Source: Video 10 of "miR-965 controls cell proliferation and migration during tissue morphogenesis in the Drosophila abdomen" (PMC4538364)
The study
The authors delete the microRNA gene miR-965 in flies and film living pupae while the abdominal epidermis is being remade. Small diploid histoblasts, grouped in nests, divide and later replace the large polyploid larval epidermal cells around them.

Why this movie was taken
It covers the early division phase (about 0-8 h after puparium formation) in a miR-965 mutant (KO1/KO2) that also carries a string mutant allele, stgEY12388, used to lower string (cdc25, a cell-cycle activator). Green, Atpα-GFP, marks cell membranes; red, histone H2-RFP, marks all nuclei. Single panel, live confocal imaging of the intact pupa. Labels: ADHN and PDHN, anterior and posterior dorsal histoblast nests; A, anterior (top); P, posterior (bottom). Scale bar 50 µm. The printed clock runs from 02:00:00 to 08:00:00, read as hours; with 37 frames this is about 10 min per frame.

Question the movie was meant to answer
How do the cells of the histoblast nests divide in this genotype, in timing, number and size?

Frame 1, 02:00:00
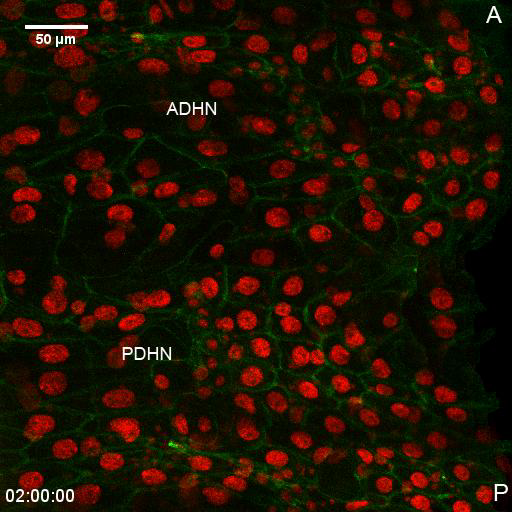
This is the dorsal abdominal epidermis early in its replacement, when two cell populations share one sheet. Larval epidermal cells are polyploid and do not divide. Histoblasts are diploid and, as known from other work, wait through larval life in G2, growing without dividing. At pupariation, ecdysone induces string, whose Cdc25 phosphatase activates Cdk1 and releases them into mitosis. Several fast divisions with little growth then partition the stored volume into smaller cells. Spreading and elimination of the larval cells come later. Here miR-965 is missing and a string allele is present to lower Cdc25, so the movie tests how the timing, number and size outcome of these divisions respond.

At 2 h, larval cells still dominate the sheet, with nuclei often 15-20 µm long and Atpα-GFP outlining broad cells. Beside the PDHN label, a small group of nuclei roughly half that diameter sits among finer, closer membranes, probably the posterior nest; a looser cluster near the ADHN label may be the anterior one. Size and grouping are the only guide, because H2-RFP marks every nucleus and some small or dim ones may lie below the epidermis. No clear condensed chromosomes or separating chromatin are visible, so the nests appear to be in interphase. One frame cannot show whether any division has already occurred.

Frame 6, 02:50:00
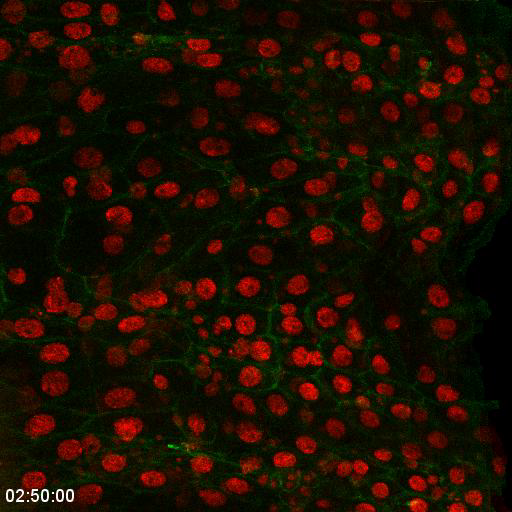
The posterior nest has probably stayed in interphase through these 50 minutes, but its neighbours are dividing. In both the anterior nest and the nest of the next posterior segment, one histoblast nucleus that was round at 02:30 has condensed by 02:40 into a small, bright H2-RFP bar, and by 02:50 a pair of small bodies lies on either side of its place, about 13 µm apart. That is what a metaphase plate giving two daughters should look like, so Cdc25 activity in this genotype is enough to drive mitosis.

In the posterior nest a loose group of about ten small nuclei, mostly 6-8 µm across, remains beside the larger larval nuclei. One looks elongated at 02:50, but none can be followed into two daughters. In other work the posterior dorsal nest starts with about five cells, and histoblasts divide three times at roughly 2.5 h intervals between 1 and 8 h (PMC2672598). Ten quiet nuclei could therefore be daughters of a division made before filming; cells held in G2 by low Cdc25 are the alternative.

The larval cells keep their neighbours and their large, evenly textured nuclei, so replacement has not visibly begun. Atpα-GFP outlines fade around the anterior nest, more likely through focus than membrane loss, so cell size there cannot be judged.

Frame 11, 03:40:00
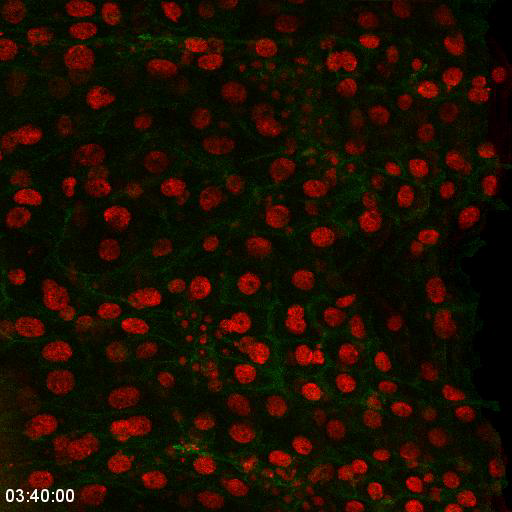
The posterior nest has now entered mitosis, so its histoblasts retain enough Cdc25 activity to activate Cdk1 and leave G2 despite the string allele. One nucleus stretches out at 03:00 and lies as two bodies by 03:10, and at 03:20-03:30 H2-RFP condenses in others into small, bright bars, consistent with metaphase plates. By 03:40 the nest holds roughly fifteen to twenty small, round nuclei, several in pairs or tight groups, where about ten looser and mostly larger ones stood before. This gain exceeds what focus drift would easily explain, since the sheet hardly moves, though most lineages cannot be followed at 10-minute sampling.

The divisions are clustered in time but not fully synchronous. The new nuclei are about 4-5 µm across at half brightness, against 6-8 µm before, which fits division without intervening growth, but Atpα-GFP is too faint to measure cell size. Two dim nuclei about 9-11 µm across stay whole at the nest's posterior end; they exceed the other nest nuclei from the start, so they could be larval or deeper nuclei as easily as histoblasts still in G2.

If the ten nuclei seen at 02:00 had already come from an earlier division, this would be the nest's second round. Neighbouring larval cells stay in place.

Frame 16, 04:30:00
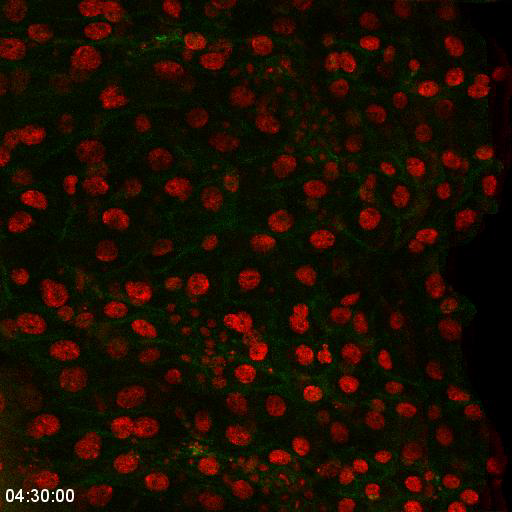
The posterior nest has probably moved from its burst of mitosis into the next interphase. Over these 50 minutes its small, bright, compact nuclei become slightly broader, dimmer and more even in H2-RFP, as expected when chromatin decondenses and the nuclear envelope re-forms. Their number stays at roughly fifteen to twenty, with no convincing new metaphase plates, so I see no second round yet. In other work, early histoblasts skip most of G1 because they carry stored Cyclin E, so these daughters may already be replicating DNA. The next mitosis would then need fresh String, which is where reduced Cdc25 should lengthen the cycle, though histone signal alone cannot separate S from G2.

The anterior nest now holds many small, closely spaced nuclei, clearest around 04:00-04:10, so it has probably divided too, but weak focus prevents counting. Larval cells keep their large nuclei and neighbours: the nests are partitioning stored volume without yet visibly displacing them.

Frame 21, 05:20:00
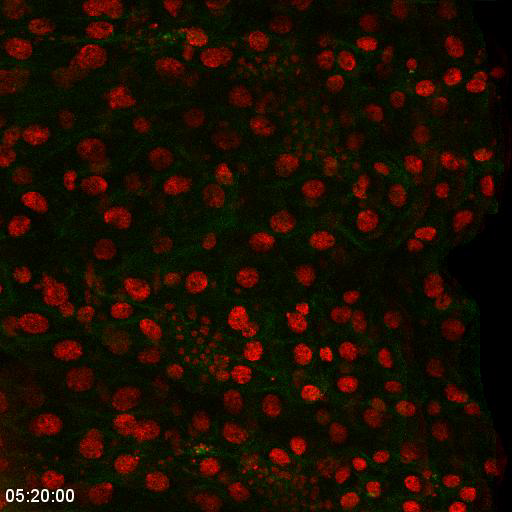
The posterior nest has passed through a second visible wave of mitosis. At 04:50 two histoblast nuclei have narrowed to bright H2-RFP bars about 3.5-4 µm wide, and by 05:00 small bodies about 4 µm across lie on either side of each bar's place, as expected when metaphase plates give separated daughters. By 05:20 roughly twenty-five small nuclei fill much the same area, many smaller than those at 04:30. More cells with smaller nuclei in an unenlarged nest is what division without matching growth should produce.

The earlier burst ran from about 03:00 to 03:40, so the waves lie roughly 1.5-2 h apart. The daughters evidently rebuilt enough Cdc25 activity to re-enter mitosis, so the string allele has not stopped cycling. In wild-type histoblasts these early cycles last about 2.5 h (PMC2672598), so this interval gives no sign of slowing, though temperature and sampling may differ.

The anterior nest shows a finer, denser array of nuclei, probably through further division, though it stays too dim to time. Larval nuclei hold their size and arrangement, so replacement has not begun.

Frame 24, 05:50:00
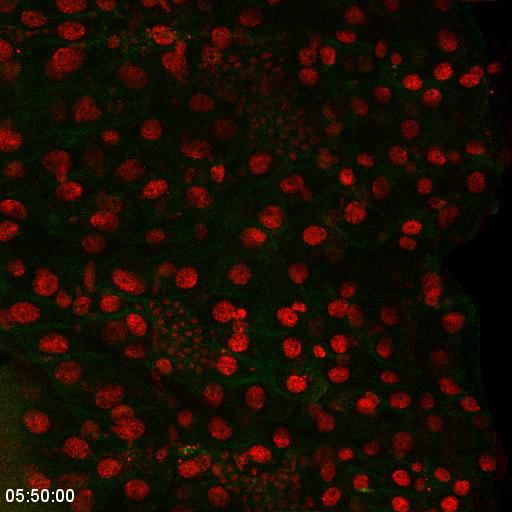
The posterior nest is finishing its second visible wave of mitosis. At 05:30 one nucleus is condensed into a short bright bar, a likely metaphase plate, and small bright bodies crowd the nest's posterior end. By 05:40 most nuclei are round and even, as expected on return to interphase. A large, mottled nucleus at that end persists until 05:40 and is gone at 05:50. The whole sheet begins to move at this moment, shifting about 7 µm, and the missing nucleus had been larger than any histoblast nucleus, so it may simply have left the focal plane or slid beneath the adjacent larval nucleus; no division of it can be seen.

Roughly thirty nuclei now share the nest, so the wave adds cells without obvious nest growth. The spread in timing within the wave could arise if cells reach the Cdc25 threshold at different moments, and low string might widen it; that is a guess.

The anterior nest, and another in the next posterior segment, also hold dense small nuclei. Larval nuclei keep their neighbours and move together with the whole sheet, so this is not replacement.

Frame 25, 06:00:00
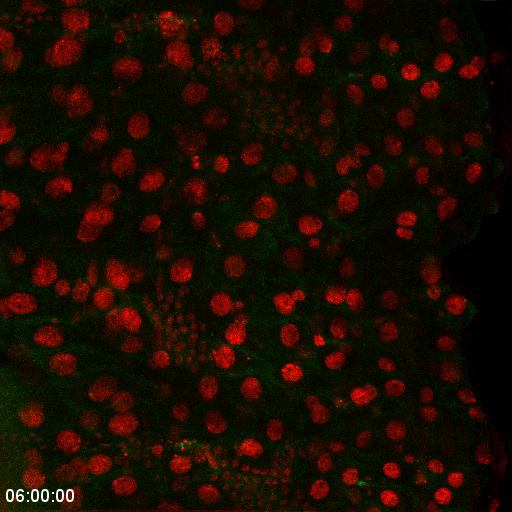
The posterior nest is now most likely back in interphase after its second visible wave. Its nuclei are small, round, fairly even in H2-RFP and regularly spaced, and I see no clear metaphase plate or separating pair. About thirty can be made out, much as at 05:50, so there is no sign of new division. Small nuclei fill its posterior end where the large mottled nucleus was lost from view, but they do not show what became of it, because the tissue is moving. If the earlier spacing of 1.5-2 h holds, the next wave would come around 06:30-07:00; at the roughly 2.5 h cycle known from wild-type histoblasts (PMC2672598) it would come after 07:00.

The nest in the next posterior segment also resolves into a dense field of small nuclei, so proliferation is not confined to one segment. Larval cells shift together with the sheet and keep their neighbours. The small compact nuclei among them, one unusually bright, could belong to cells beneath the epidermis, such as hemocytes; they give no evidence of larval cell division or death.

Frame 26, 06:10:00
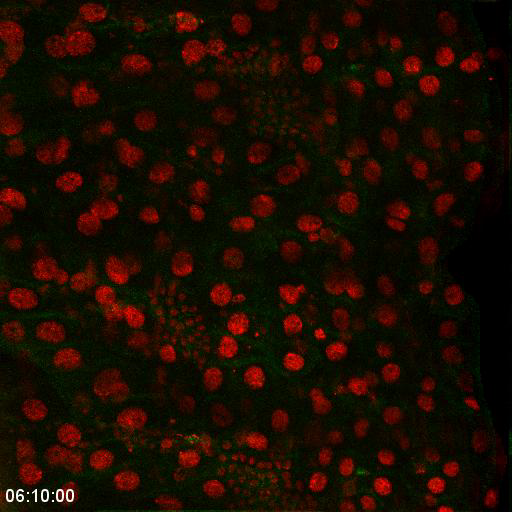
The posterior nest most likely remains in interphase between division waves. Its thirty or so nuclei stay small, round and even in H2-RFP, with no clear metaphase plate or separating pair, and the area they fill has not visibly grown. Known biology suggests the cells may be replicating DNA or rebuilding String for the next mitosis, but histone signal cannot tell these apart.

The anterior nest and the one in the next posterior segment now resolve into closer, more regular arrays of small nuclei, with faint Atpα-GFP between some of them. Better focus explains this more simply than new division, but it supports the view that all three nests have already partitioned into many small cells.

Larval cells shift anteriorly together and keep their neighbours, as expected if the pupa moves or its muscles contract, so this is not replacement. The bright compact nucleus among them persists without dividing, and its origin remains unclear.

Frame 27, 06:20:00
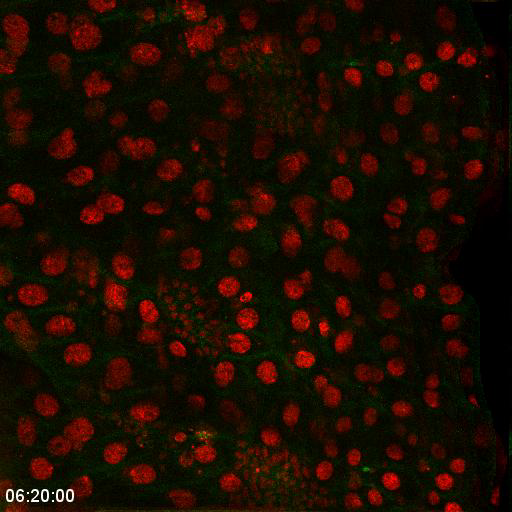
The posterior nest most likely stays in interphase, about an hour after its second mitotic wave. Its histoblast nuclei remain small, round and dim in H2-RFP, with no convincing metaphase plate or separating pair, and the nest has not clearly enlarged. A single small bright body in the next posterior segment's nest could be condensed chromatin from an early third division, but one frame cannot establish that, and softer focus there and in the anterior nest prevents counting.

Neighbouring larval cells move anteriorly and laterally with the nest, while those near the flank barely move. This uneven shift suggests passive deformation, probably from muscle contraction, rather than replacement. One larval nucleus now shows a crease; a fold or motion during scanning is likelier than division in a polyploid cell. A small compact nucleus beside another larval nucleus brightens and shifts slightly relative to it, which modestly favours a separate cell, perhaps a hemocyte beneath the epidermis.

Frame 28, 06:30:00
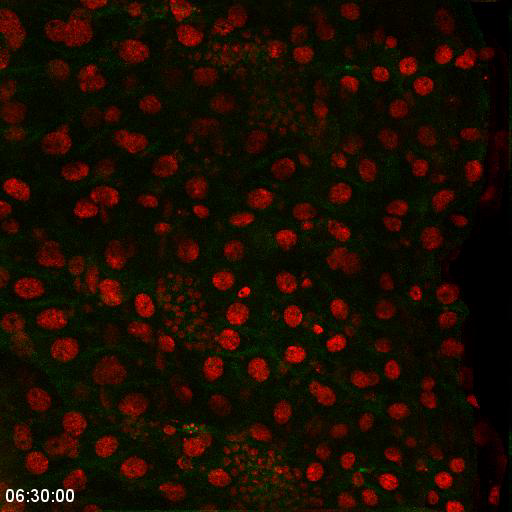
The posterior nest still appears to be in interphase, about 70 minutes after its second mitotic wave. Its histoblast nuclei remain small, round and even in H2-RFP, with no clear metaphase plate or separating pair, and the nest has not visibly enlarged. A third wave predicted for 06:30-07:00 is therefore not yet evident. The cells may be replicating DNA or rebuilding String, but the histone signal cannot show which.

The anterior nest and the one in the next posterior segment resolve again into many separate small nuclei, most simply through recovered focus. The possible condensed body in the latter cannot be traced into a division, so I would not count it.

The crease in the larval nucleus beside the posterior nest has gone, leaving one whole nucleus, which favours a motion artefact over division. Larval cells keep their neighbours as the sheet drifts. The two bright compact nuclei shift slightly relative to them, consistent with separate cells, perhaps hemocytes.

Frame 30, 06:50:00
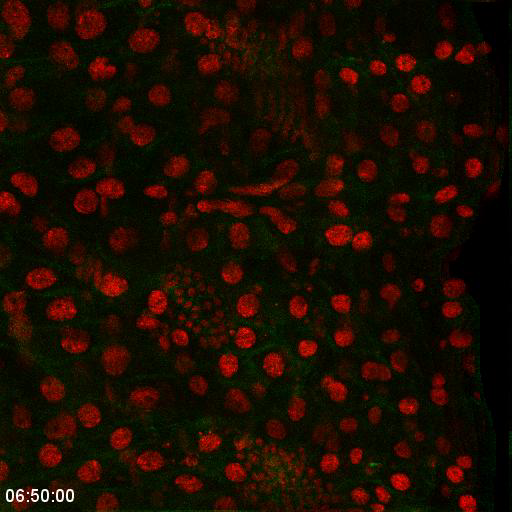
The posterior nest most likely remains in interphase, now about 90 minutes after its second visible mitotic wave. Its nuclei, about thirty, stay small and mostly round with no convincing metaphase plate, and the nest has not clearly spread. Most of the 06:30-07:00 window set by the previous spacing has passed. This does not mean the cycle is abnormally slow: wild-type histoblasts take about 2.5 h per early cycle (PMC2672598), and cycles slow after about 3 h of pupal life (PMC8967408), so a nest at this stage would not yet be due. Slow rebuilding of String under the mutant allele is possible but not needed to explain the wait.

The tissue probably twitched during the 06:50 scan: larval nuclei between the anterior and posterior nests look drawn out sideways and the anterior nest is streaked, while flank nuclei change less. This is motion during scanning, so it shows neither reshaping nor division.

Both bright compact nuclei persist at 06:40 but are out of view at 06:50, although adjacent larval nuclei remain sharp. This favours separate cells such as hemocytes leaving the plane; small fragments nearby at 06:40 leave cell death possible.

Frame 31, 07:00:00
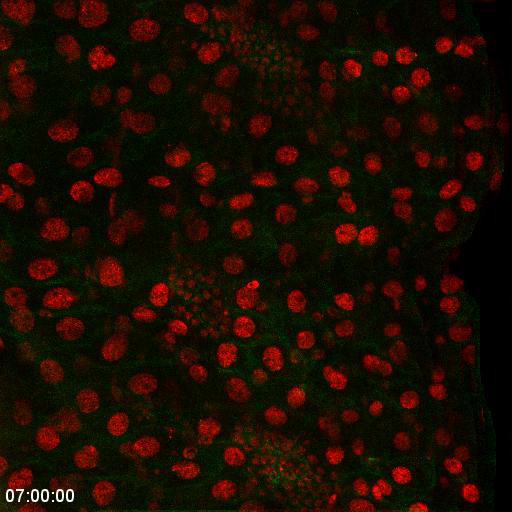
The posterior nest most likely remains in interphase, now about two hours after its second visible mitotic wave began. Its histoblast nuclei are still small, mostly round and similar in number, with no convincing metaphase plate or separating pair, and the nest has not spread. The 06:30-07:00 window set by the earlier spacing has therefore passed without a visible third wave. That interphase is longer than the one before, but still within the roughly 2.5 h early cycle of wild-type histoblasts (PMC2672598), so it needs no special effect of low String. Scattered divisions could also slip between 10-minute samples.

The anterior nest resolves again into a dense, regular array of small nuclei with faint Atpα-GFP between them, which reflects recovered focus rather than new division. The drawn-out larval nuclei are oval again, confirming that motion during the 06:50 scan distorted them.

A very bright, compact, apparently two-lobed body overlaps the larval nucleus lateral to the posterior nest. A similar body sat beside this same larval nucleus until 06:40, so it is probably the same one back in the plane. The larval nucleus stays whole, so the body probably belongs to a separate cell: a hemocyte, or a dying cell with condensed chromatin.

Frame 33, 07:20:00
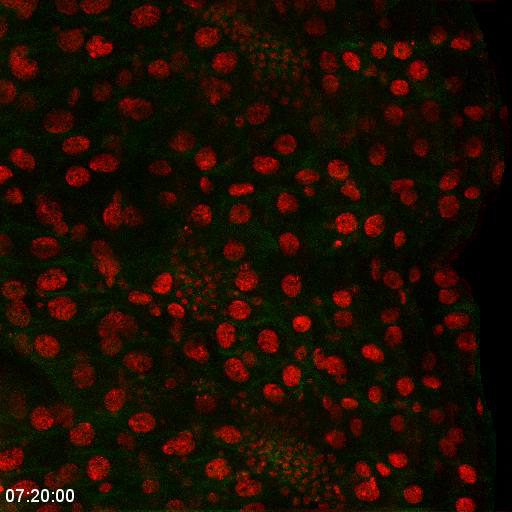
The posterior nest may be starting a scattered third visible round of division. At 07:20 several histoblast nuclei near its middle and posterior end are small and bright in H2-RFP, as expected for condensed chromatin or newly separated daughters, but they differ little from those of 07:00 and their number is unchanged at about thirty. I cannot identify a definite metaphase plate or follow one nucleus into two, and softer focus at the nest's anterior end limits the count, so this remains tentative. If real, it comes about 2.5 h after the second wave began, which matches the early cycle of wild-type histoblasts (PMC2672598) and does not point to slowing by low String. In the next posterior segment's nest a few narrow, bright bodies at 07:10 could also be metaphase chromatin, but motion and blur keep them unproven.

The two-lobed bright body no longer overlaps the larval nucleus at 07:10; a dimmer compact body lies at that nucleus's edge instead, and the nucleus is intact, supporting a separate cell. A compact body beside paired flank nuclei at 07:20 could be another hemocyte. Speckles near a dim larval nucleus posterior to the nest could be cell debris, but do not establish larval cell death. Larval cells again drift anteriorly together, without visible replacement.

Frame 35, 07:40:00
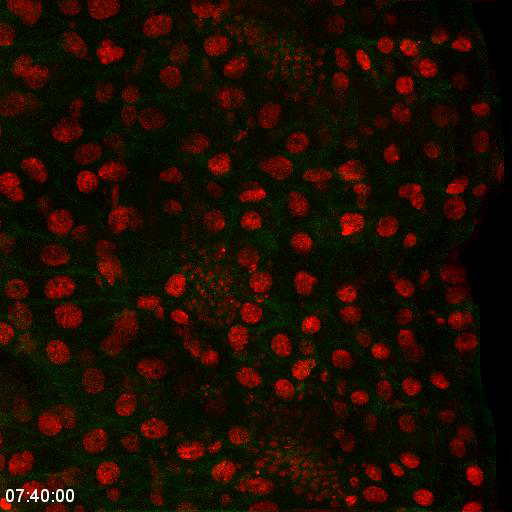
The posterior nest is probably in a third visible round of mitosis. At 07:30 several histoblast nuclei near its middle are small and very bright in H2-RFP, two of them narrow, roughly parallel bars, as expected for metaphase plates or separating chromatin. By 07:40 the middle of the nest holds many finer, crowded bodies, as newly separated daughters would look, in much the same area. Blur breaks the signal into specks by then: counts range from about thirty to forty-odd depending on how small a body is accepted, so a doubling is not shown, and I cannot follow any single division. This wave begins roughly 2.5 h after the second, against 1.5-2 h before. Such an interval is normal for wild-type early cycles (PMC2672598), so it gives no evidence that String is limiting.

The anterior nest and the one in the next posterior segment stay densely nucleated, but motion streaking there hides any mitosis. The compact body near the paired flank nuclei moves onto one of them while that larval nucleus stays whole, favouring a mobile cell such as a hemocyte. Larval cells keep their neighbours.

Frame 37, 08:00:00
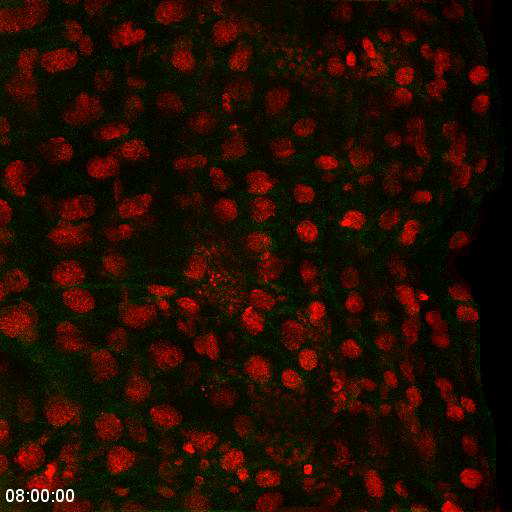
The movie ends with the posterior nest still a crowded patch of small cells, probably during or after a third visible division round, and with its surrounding larval cells still in place. At 07:50 most of its nuclei are small, dense and dim in H2-RFP, but blurred, so interphase is likely rather than certain. Brighter compact bodies lie at its anterior end and beside a larval nucleus at its posterior end. By 08:00 the nest looks compressed, but neighbouring larval nuclei are doubled or misshapen, so tissue movement during scanning explains this better than cell loss.

A cluster of tiny, bright round bodies appears inside the nest at 08:00. They are finer than the surrounding nuclei and show no plate or paired arrangement, so a fragmenting dying cell, or a hemocyte carrying debris, is as plausible as mitotic chromatin.

Over six hours, about ten visible nuclei became at least thirty without clear nest expansion: division outpaced growth despite the string allele. The third round and any final count remain tentative. Faint Atpα-GFP prevents measuring cell size, and any rescue needs several matched animals.

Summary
The abdominal epidermis holds two cell populations. Polyploid larval cells form the existing skin, while diploid histoblasts, known from other work to wait in G2, divide once Cdc25 (String) activates Cdk1. Early histoblast divisions are largely cleavage-like, splitting stored volume with little growth between them; wild-type nests make three rounds of about 2.5 h each by 8 h (PMC2672598).

Here the first visible divisions are in the anterior nest and the nest of the next posterior segment, where a condensed bar at 02:40 gives two bodies by 02:50. The posterior nest looked quiet until 02:50, with about ten nuclei, possibly daughters of a division before filming, since such a nest starts with about five cells (PMC2672598). A clustered but not fully synchronous wave followed at about 03:00-03:40, leaving roughly fifteen to twenty. A second wave at 04:50-05:40 left about thirty smaller nuclei in much the same area. The nest then stayed in apparent interphase until a probable third wave at about 07:20-07:40, too blurred to count. The other two nests also became dense with small nuclei, but their later waves could not be timed. Larval cells kept their large nuclei and mostly their neighbours, so visible replacement had not begun. From 05:50 the whole tissue moved, and by 08:00 this obscured the nests.

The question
The movie answers partly. Histoblasts of this genotype do divide, in loose waves about 1.5-2 h and then about 2.5 h apart. Visible posterior-nest nuclei rise from about ten at 02:00 to about thirty by 05:50. Their nuclei shrink, from 6-8 µm to 4-5 µm at the first wave, without clear nest expansion, as expected when division outpaces growth. Cell size cannot be measured because Atpα-GFP is too faint. In the paper's control movie, loss of nuclear GFP into the cytoplasm marks posterior-nest waves near 02:00-02:40 and 05:40-06:20, and in its miR-965 mutant movie near 01:00, 04:00 and 06:30-07:00, less evenly. Cycling here is therefore no slower than in either, and three waves within 8 h are normal. Single animals, different markers and unknown temperature mean that rescue of timing or synchrony is not shown.

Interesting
1. Two large, dim nuclei sat at the posterior nest's posterior end from 02:00, and a mottled one there was lost from view at 05:50, just as the tissue began to move. They could be undivided histoblasts that lag, or larval or deeper nuclei, as they exceeded the other nest nuclei from the start. Low confidence. Test with FUCCI and a histoblast marker, at 2-minute intervals.

2. Bright compact bodies moved over or beside intact larval nuclei (06:20-07:10), and tiny bright bodies appeared inside the posterior nest at 08:00. The former are probably hemocytes; the latter could be a dying histoblast, engulfed debris or mitotic chromatin. The paper's miR-965 mutant apoptosis movie shows histoblasts breaking into many fragments; no such widespread fragmentation is seen here up to 07:50. Low confidence about identity. Test with a hemocyte marker and a caspase reporter.

3. Atpα-GFP outlines of larval cells weakened between 02:00 and 05:20, while H2-RFP stayed bright. Bleaching or a deeper focal plane is likeliest, but membrane remodelling or loss of the sodium pump is possible. Low confidence. Test with full z-stacks, unexposed pupae of matched age and a second membrane marker.

